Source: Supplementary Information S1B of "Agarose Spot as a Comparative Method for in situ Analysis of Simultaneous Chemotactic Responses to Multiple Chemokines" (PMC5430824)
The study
The authors place small drops of agarose gel, with or without a chemokine, on a glass-bottomed dish, cover them with medium containing cells, and examine how cells behave around and under the spots.

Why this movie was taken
It is an example of time-lapse cell tracking in the assay. Human prostate cancer PC-3 cells are filmed with a spot containing the chemokine CCL21. The images look like unlabelled transmitted light (grey). The curved line is the edge of the agarose spot; judging by its curvature, the spot is at upper right and open medium at lower left. Coloured dots and lines are manual ImageJ tracks of individual cells, not fluorescence. The tracked cells appear to be the set chosen away from the spot, but the caption does not confirm this. Single panel; one image every 5 min; the printed clock runs from 04:00 to 19:00, read as hours:minutes. No scale bar.

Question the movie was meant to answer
How do individual cells move over time, how far and in what directions, relative to the chemokine-containing spot?

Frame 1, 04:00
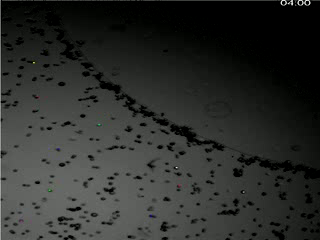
PC-3 prostate cancer cells are lying on glass outside an agarose spot loaded with CCL21, which should be diffusing out to form a gradient that is highest at the gel and fades into the medium. In other systems CCL21 binds CCR7, a Gi-coupled receptor, and PI3K and Rac signalling then biases actin-driven protrusion up-gradient. PC-3 cells crawl slowly by adhesion and contraction, so persistent movement takes hours to show. The experiment asks whether individual cells head for the spot or simply wander; a bias would suggest chemotaxis, though only a chemokine-free spot could exclude other effects of the gel.

At 04:00 the cells are mostly compact, rounded or slightly elongated, singly or in small clumps, with few obvious long protrusions at this resolution, so many are probably still only partly spread. A dense, nearly continuous band of cells already lines the gel edge, while almost none lie inside it. That band could be early recruitment, but cells settling off the sloping gel and piling up at its foot would look the same, and one frame cannot separate them. The ten or so marked cells, spread over the open glass at differing distances from the edge, have no visible paths yet, so this frame is their positional baseline.

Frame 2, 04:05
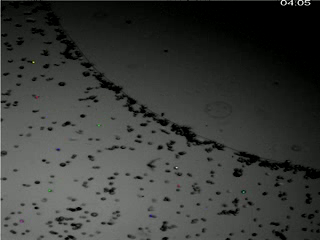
Over these five minutes the PC-3 cells hold their positions, which fits slow, adhesion-limited crawling. The marked cells shift by no more than about the size of their marks, with no shared direction toward the gel, so any bias is still within the uncertainty of manual tracking. An adherent cell crawling by adhesion and contraction would be expected to cover only a small fraction of its own length in one interval. Lamellipodia may already be probing the CCL21 gradient, but protrusions that small would not be resolved here.

The band at the gel edge also stays essentially unchanged, so recruitment, if it is happening, is not fast enough to see in five minutes. A few faint bodies over the spot appear or vanish between frames, but the gel side is still almost black and the image is brightening, so some of this is only visibility; any that truly move are probably unattached cells or debris in the medium above, not cells invading beneath the agarose.

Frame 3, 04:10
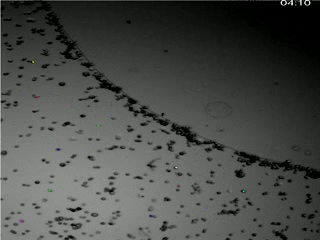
The PC-3 population still shows no collective movement toward the CCL21 spot: the marked cells move by no more than about the size of their marks, and the band at the gel edge keeps its outline. A few unmarked cells and clumps shift more. One compact clump just outside the gel moves a fraction of its width, roughly along the edge, and looks rounder, while a few cells farther out shift slightly the other way. The mixed directions argue against a shared chemotactic response here. Such quick, small shifts probably reflect loosely attached cells rocking or changing shape, although local protrusion and contraction could also contribute.

Inside the spot, one small body near the edge looks more elongated but stays in place. It could be a cell beginning to spread or a slight change in focus, so it is not evidence of invasion. Another faint rounded body appears over the gel, again consistent with something drifting above it.

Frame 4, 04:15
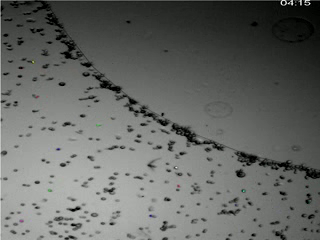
The PC-3 cells remain essentially in place, so fifteen minutes of filming still shows no measurable bias toward the CCL21 spot. The marked cells have neither lengthened visibly nor left their starting positions, and neighbours that serve as landmarks keep the same spacing. The clump just outside the gel that shifted in the last interval now barely moves, which suggests a brief rocking or settling rather than the start of persistent migration.

In the thickest part of the edge band, individual rounded outlines with paler centres stand out more clearly, mainly because the image is still brightening. They indicate a pile of closely packed, poorly spread cells, which probably have limited traction whatever CCL21 signal they sense. The band neither thickens nor advances into the spot, and the small body just inside the edge stays put. The brightening also brings a large oval and a dark body over the gel out of the black part of the image. They need not have just arrived; the oval is far larger than a cell and is probably a bubble or attached material, so neither is evidence of invasion.

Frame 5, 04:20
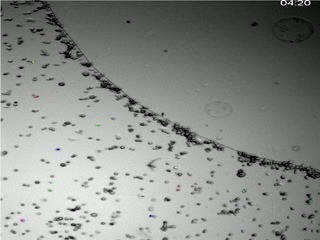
The PC-3 cells remain anchored over this interval, so twenty minutes of filming still gives no sign of directed travel toward the CCL21 spot. Single cells, pairs and small clumps across the open glass keep almost the same spacing. The marked cell farthest from the gel shifts slightly toward it, but by less than its own mark; one such step cannot be told from tracking error or a small change of shape. Cells could be remodelling adhesions or extending fine lamellipodia without moving their bodies, but that is a guess at this resolution. Some cells look paler in the middle, but the whole field has brightened, so this is not evidence of spreading.

The edge band neither grows nor crosses into the spot. The large oval and the dark body over the gel stay exactly where they were, as a trapped bubble or something stuck to the gel would.

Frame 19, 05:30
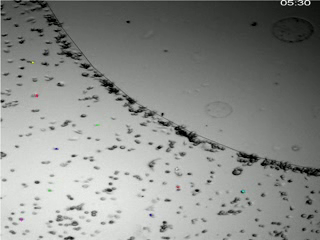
The PC-3 cells are still making only short, uncoordinated moves, with no common drift toward the CCL21 spot after 70 more minutes. Most marked cells end within about a mark's width of where they began. The clearest mover, on the open glass well away from the gel, shifts slightly away from it, and others go sideways or a little closer. This looks like local probing with weak traction, though some of it may be tracking error. The larger clump just outside the gel creeps along the edge by less than a cell length, mostly late in the interval, so it is not fixed in place as its earlier pause suggested.

At the gel edge, parts of the band become darker and more compact, and a narrow clear strip opens between some clumps and the boundary. The boundary itself does not move, so the cells are probably pulling together through cell–cell adhesion and actomyosin contraction, although a focus change could contribute. No cells have visibly advanced beneath the spot, and the stationary oval further supports trapped or attached material.

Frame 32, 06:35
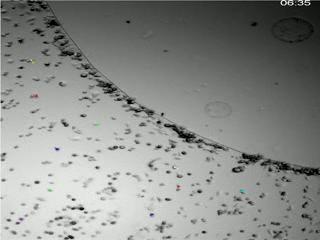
The PC-3 cells are now changing shape and neighbours more than position, and after another 65 minutes they still show no shared drift toward the CCL21 spot. Most marked cells stay within about a mark's width of where they were. The clearest movers, one beside the upper band and one below the far edge, slide only about half a cell length, roughly along the boundary, so their paths look more like slow wandering than chemotaxis.

On the open glass, a branched clump loosens and leaves separate, compact cells, and a pale neighbour becomes darker and rounder. Weak cell–cell contacts and cortical contraction could explain this, though focus may add to the darkening. The larger clump just outside the gel lengthens and leans toward the edge band, so its slow creep along the edge was not persistent.

Within the band, some clusters open while others lie flatter along the boundary, suggesting local rearrangement of contacts. No cells have visibly crossed under the agarose.

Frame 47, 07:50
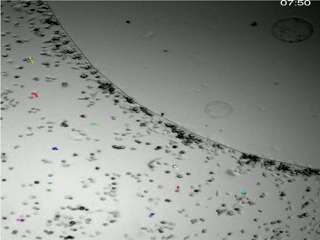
The PC-3 cells are now loosening their contacts and wandering slowly, with still no shared approach to the CCL21 spot. Several marked cells drift sideways or away from the gel; the one farthest out moves by more than half a cell length and the one below the far edge begins to slip away, while those below the middle of the edge barely leave their marks. Nearby unmarked cells hold position, so stage drift is unlikely to explain this. Such paths look like weakly persistent random crawling.

The clump just outside the gel comes apart, mostly between 07:00 and 07:25: dark cells now sit against the band, and only a pale, blurred remnant stays behind. Its lean toward the band was probably part of this, through cell–cell adhesion and traction, though partial detachment would also fit. Other clumps on the open glass separate into single cells, yet one row of neighbours draws together into a compact, elongated body.

Along the middle of the edge, the flattened band breaks into more distinct cells, some spreading back onto the glass. No cell visibly crosses under the agarose.

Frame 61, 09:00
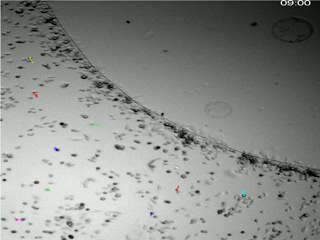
The first PC-3 cells now appear to be testing the gel margin, while those on open glass still wander without a shared heading. Along the middle and far stretches of the edge, faint, ragged outlines and thin streaks build up on the gel side of the boundary, gradually from about 08:25, and stay attached to the band rather than coming and going like drifting debris. They are probably thin protrusions or flattened cells wedging under the agarose, as Rac-driven spreading toward CCL21 would allow. The boundary has looked doubled since early in the recording and its line stays in place, so gel lifting or shifting is unlikely to produce the outlines. No whole cell is clearly inside the spot yet.

The marked cells move far less: most stay within about a mark's width, and one below the middle of the edge steps slightly away from the gel. The elongated body formed from neighbouring cells shortens and rounds up by 08:15, consistent with cohesion and cortical contraction.

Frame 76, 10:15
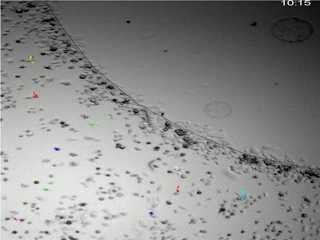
PC-3 cells now appear to be entering the spot. The faint protrusions at the margin have become a fringe of pale, flattened, cell-sized outlines on the gel side. The fringe widens gradually to about two to four rounded-cell diameters, deepest along the far stretch of the edge, and the first few outlines also show inside the upper stretch. The boundary line itself has not moved, so these are cells rather than a shifting gel edge. The flat, low-contrast shapes suggest cells squeezing between agarose and glass, probably by actin-driven spreading. CCL21 could guide this, but crowding or confinement might contribute, and crawling over the gel is not excluded.

In the band, a strand of cells lying along the edge frees one end at about 09:40–09:50 and swings out onto the glass by 10:00, hinged on a dark clump. The strand bends as a unit, so its cell–cell contacts probably outlast its attachment to the edge.

Marked cells still show no shared approach; the clearest mover, below the far edge, backs away by about a cell length. The response is therefore confined to cells already at the margin.

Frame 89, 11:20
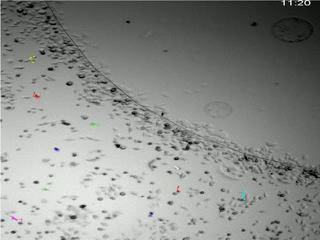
The packed PC-3 band is now opening out, as cells that had sat in dark piles at the gel edge spread into separate, paler, flatter shapes. The densest clumps thin gradually on both sides of the boundary, and the strand that swung onto the glass breaks into individual cells by about 11:00, so its contacts did not last. Stronger adhesion to the glass probably now outcompetes cell–cell cohesion. Pale outlines multiply inside the sparsely entered upper stretch of the margin, while the existing fringe elsewhere fills in and gains at most about one cell diameter. Entry is therefore broadening along the edge more than deepening, and because cells also spread outward, crowding could contribute alongside CCL21.

Well out on the glass, one cell darkens and rounds abruptly by 10:35, then pales again by 11:20; another nearer the gel rounds up around 10:50–11:10. This could be mitotic rounding, but no daughters are resolved, and contraction or partial detachment would look similar.

Marked cells mostly double back within their existing tracks, with no shared approach.

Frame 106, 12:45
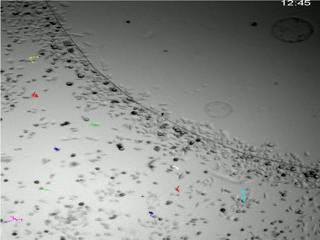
The PC-3 band keeps loosening into a more open layer of spread cells, and the margin now looks like a continuous crawling population rather than a pile. The far end of the edge, the densest part left at 11:20, opens last: its dark mass thins gradually into separate, paler outlines on both sides of the boundary, with only the very end still packed. Cells are probably trading cell–cell cohesion for adhesion to the glass. The fringe inside the spot fills with more outlines but gains little depth, so the cells may be slowed by the tight space under the agarose, or may be only weakly guided by a CCL21 gradient that diffusion has flattened.

Out on the glass, a dark clump far from the gel also loosens into pale cells, so spreading is not limited to the margin. By contrast, one pair nearer the gel draws into a compact body. Among the marked cells, one near the thick band steps about a cell length toward it, while the farthest moves a similar distance away: still no shared heading.

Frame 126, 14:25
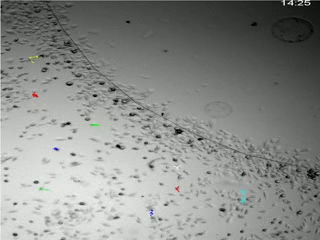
The PC-3 cells at the margin keep spreading and are now moving into the spot as individuals. Along the upper and middle stretches of the edge, a few slender, pale cells lie slightly ahead of the main fringe, while the band behind them thins into separate, elongated outlines. Entry therefore continues slowly, probably by adhesive crawling under or along the agarose. Cohesion persists locally: one edge clump contracts into a dark knot by 14:25, and the far end stays packed.

On open glass, one elongated cell near the middle marked cells rounds up by 13:20, stays round through 13:50, and is pale and irregular again by 14:10. That duration fits mitosis better than the earlier roundings did, but daughters are not resolved, so temporary contraction remains possible.

The farthest marked cell's path reaches the field border, away from the gel, and is gone by 13:35; the cell probably left view. One marked cell below the middle shifts slightly gelward, and most others barely move, so there is still no shared heading.

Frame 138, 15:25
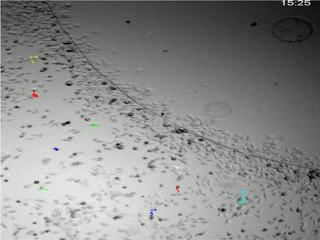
The PC-3 cells keep exchanging compact shapes for spread ones, while entry into the spot proceeds only slowly. The dark knot at the edge flattens gradually along the boundary, so its contraction was temporary. Just outside, a dark, rounded cell or small cluster holds its shape until about 14:45, then opens into an irregular, multi-armed form by 15:25. This fits protrusions re-forming adhesions to glass; spreading after mitosis is possible, but no daughters are resolved. The far end stays packed.

Inside the gel, the fringe fills a little along the middle of the edge but its front barely advances. The space beneath the agarose may limit crawling, or CCL21 guidance may be weak.

On open glass, a faint, forked cell between two marked cells becomes a darker, slender spindle without moving far. One marked cell below the middle steps sideways and slightly gelward only after 15:15, whereas the one below the far edge steps sideways and slightly away. Others barely move, consistent with intermittent, unbiased crawling.

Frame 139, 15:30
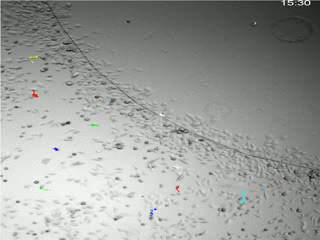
The PC-3 cells hold their positions over these five minutes, and entry into the spot does not measurably advance. Many dark, rounded cells turn paler with thin dark rims, both near the edge and on open glass. The stationary dark body over the gel also turns bright and the large oval fades, so a focus shift explains this better than cells across the field spreading at once. The curved cell outside the edge gains a bright streak at its base without changing place, probably for the same reason.

Because refocusing alone can make a round cell look pale, some of the paling I earlier read as spreading may be optical; the slower changes in outline and spacing are stronger evidence.

The fringe under or along the gel keeps its depth, and the far end stays clustered. Only the marked cell low on the open glass shifts, by less than about a mark's width, which is within tracking error. There is still no shared heading toward CCL21.

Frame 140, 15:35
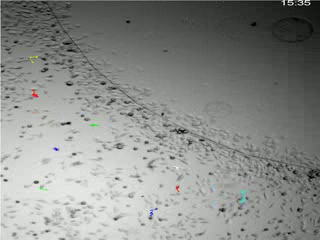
The PC-3 cells essentially stay put over these five minutes, with no measurable advance into the CCL21 spot. Many rounded cells that had turned pale at 15:30 are dark again in the same places, both near the edge and on open glass. The stationary body over the gel darkens with them and the oval sharpens, so the earlier paling was almost certainly a brief focus shift, not cells flattening and rounding up again. The curved cell outside the edge also loses its bright streak but keeps its arc, so that streak was optical too.

These dark cells therefore remain compact, probably because they are weakly spread, while flatter neighbours lie among them. The fringe inside the spot keeps its depth, and the far end stays clustered. Marked cells remain within tracking error, still with no shared heading. So short an interval cannot rule out slow guidance of the cells at the margin.

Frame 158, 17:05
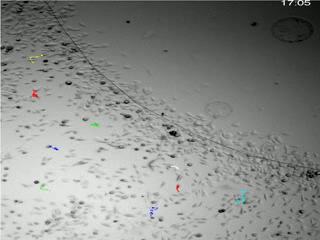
The PC-3 cells are still switching between spread and contracted states, while the front inside the spot moves slowly forward. Along the upper and far stretches of the edge, scattered pale, slender cells now lie just beyond the fringe, and the front as a whole gains about one rounded-cell diameter in an hour and a half. This fits slow crawling by individuals under or along the agarose, possibly CCL21-guided.

Just outside the middle of the edge, the open cluster of dark cells shortens and, between 16:50 and 17:05, collapses into a compact body, probably through cell–cell adhesion and actomyosin contraction. Farther out, a small group resolves into a rounded cell with a long, thin streak pointing away from the gel by 16:50; this may be a drawn-out process, though aligned neighbours would look similar.

Among marked cells, the one nearest the upper edge band steps gelward by more than half a cell length by about 16:40, while one on open glass begins to step away from about 16:35. Most others barely move, so there is still no shared heading.

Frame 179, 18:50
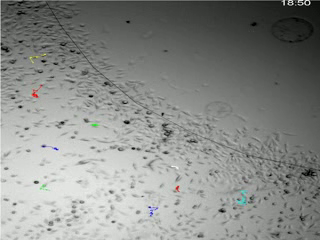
The PC-3 cells at the margin are infiltrating the spot a little farther, as individuals rather than as a sheet. The fringe fills in along the middle and far stretches, and more slender cells lie at its front, several pointing into the gel. This fits elongated, adhesive crawling in a tight space; CCL21 may orient it, though crowding behind remains an alternative.

Just outside the edge, the compact cluster loosens from about 17:40 and by 18:50 is a ragged string of separate cells, so its contraction was again reversible. Farther out, the long streak gives way by 18:00 to a row of compact cells, so the drawn-out process I suggested was more likely aligned neighbours that then contracted.

One marked cell near the upper band moves a little over a cell length gelward in several steps from about 17:25 to 18:30, and another edges slightly gelward late. One on open glass retreats by 18:00, and most others barely move. Two gelward moves do not establish a shared heading.

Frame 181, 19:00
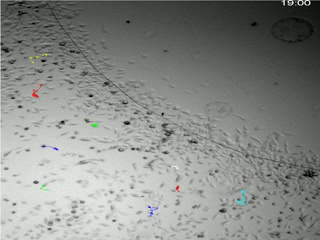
The PC-3 cells essentially hold their positions over these last ten minutes, as expected for slow, adhesion-limited crawling. The marked cell near the upper band edges slightly gelward, within tracking error, while the other marked cells, the fringe inside the spot and the ragged string of cells outside the edge stay put.

Over the 15 hours, the cells still tracked end within about three cell diameters of their starts. Three finish closer to the gel, two of them near the upper band; three finish farther away, the clearest below the far edge; and three are about as far as they began. Cells out here therefore behave like weakly persistent wanderers, probably because the CCL21 gradient is shallow at that distance or their response is weak. In another agarose-spot study with endothelial cells, cells touching the border moved directionally while remote cells moved randomly whatever the spot held (PMC10605981).

By contrast, unmarked cells at the margin did enter, and the front now lies roughly seven or eight cell diameters inside. CCL21 may have guided them, and crowding may have helped. The authors' protocol video reports almost no moved PC-3 cells for buffer-only spots, which argues against crowding alone, but that count comes from other dishes.

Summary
In this assay CCL21 should diffuse from the agarose into the medium. In other systems CCR7 signalling through PI3K and Rac then biases protrusion up-gradient, while movement itself depends on adhesion to the glass. At 04:00 the PC-3 cells were mostly compact, and a dense band already lined the gel edge, from early recruitment or from settling. Until about 08:00 they mainly changed shape and contacts, with little net movement. From about 08:25 thin protrusions or flattened cells appeared on the gel side, and by 10:15 they formed a fringe about two to four rounded-cell diameters deep. The packed band meanwhile opened into paler, spread cells, most of it by 12:45, probably as adhesion to glass overcame cell–cell cohesion. Entry then deepened slowly but steadily, as individual slender cells moved ahead, until the front lay about seven or eight diameters inside at 19:00. Tracked cells outside mostly doubled back or took short steps. The brief paling at 15:30 was a focus shift, but the change in outlines and spacing since 05:30 is real.

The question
The movie answers this partly. Displacement and direction are clear for the ten tracked cells: those still in view end within about three cell diameters of their starts. Three finish closer to the gel, two of them near the upper band; three finish farther away, the clearest having backed off below the far edge from about 07:50; three are about as far as before, and one left view away from the gel by 13:35. There is no shared heading toward the spot. This matches another agarose-spot study, in which border cells moved directionally and remote cells randomly (PMC10605981). Margin cells do enter (10:15, 15:30, 19:00), so these tracks miss the strongest response; a companion movie of the same field tracks such cells, and several travel well into the spot on winding paths, some turning back. Without a scale bar or its own chemokine-free spot, this movie gives no absolute speeds and cannot by itself show that CCL21 directs entry. The authors' protocol video reports about 80 moved PC-3 cells for 100 nM CCL21 and almost none for buffer, which supports a chemokine effect but not, alone, a directional one.

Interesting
First, entry begins hours into filming and overlaps with the band opening. Spreading, rather than sensing, may set when invasion starts. Crowding may add a push, but the near-zero buffer count argues that it is not enough alone. I am confident of the timing but not the cause. Time-lapse of blank spots, CCR7 blockade and different seeding densities would test it.

Second, spread cells near the margin share local long axes, but not one direction: by 15:30 and 19:00 those inside the middle stretch lie mostly along the edge, while those inside the upper and far stretches lie oblique to it. Neighbour alignment or confinement would fit this better than a simple turn up-gradient. My confidence is low, because the image seems stretched sideways and directional shading adds its own axis. Measuring axis angle in undistorted images, with actin labelling and blank spots, would help.

Third, clusters contract and reopen, as in the edge knot at 14:25 and the cluster that compacted by 17:05 and loosened by 18:50. This suggests a shifting balance between cohesion, contractility and adhesion to glass. I am confident it is reversible but unsure of the mechanism. Myosin inhibition, cadherin blocking and a nuclear marker to identify mitotic rounding would separate the possibilities.

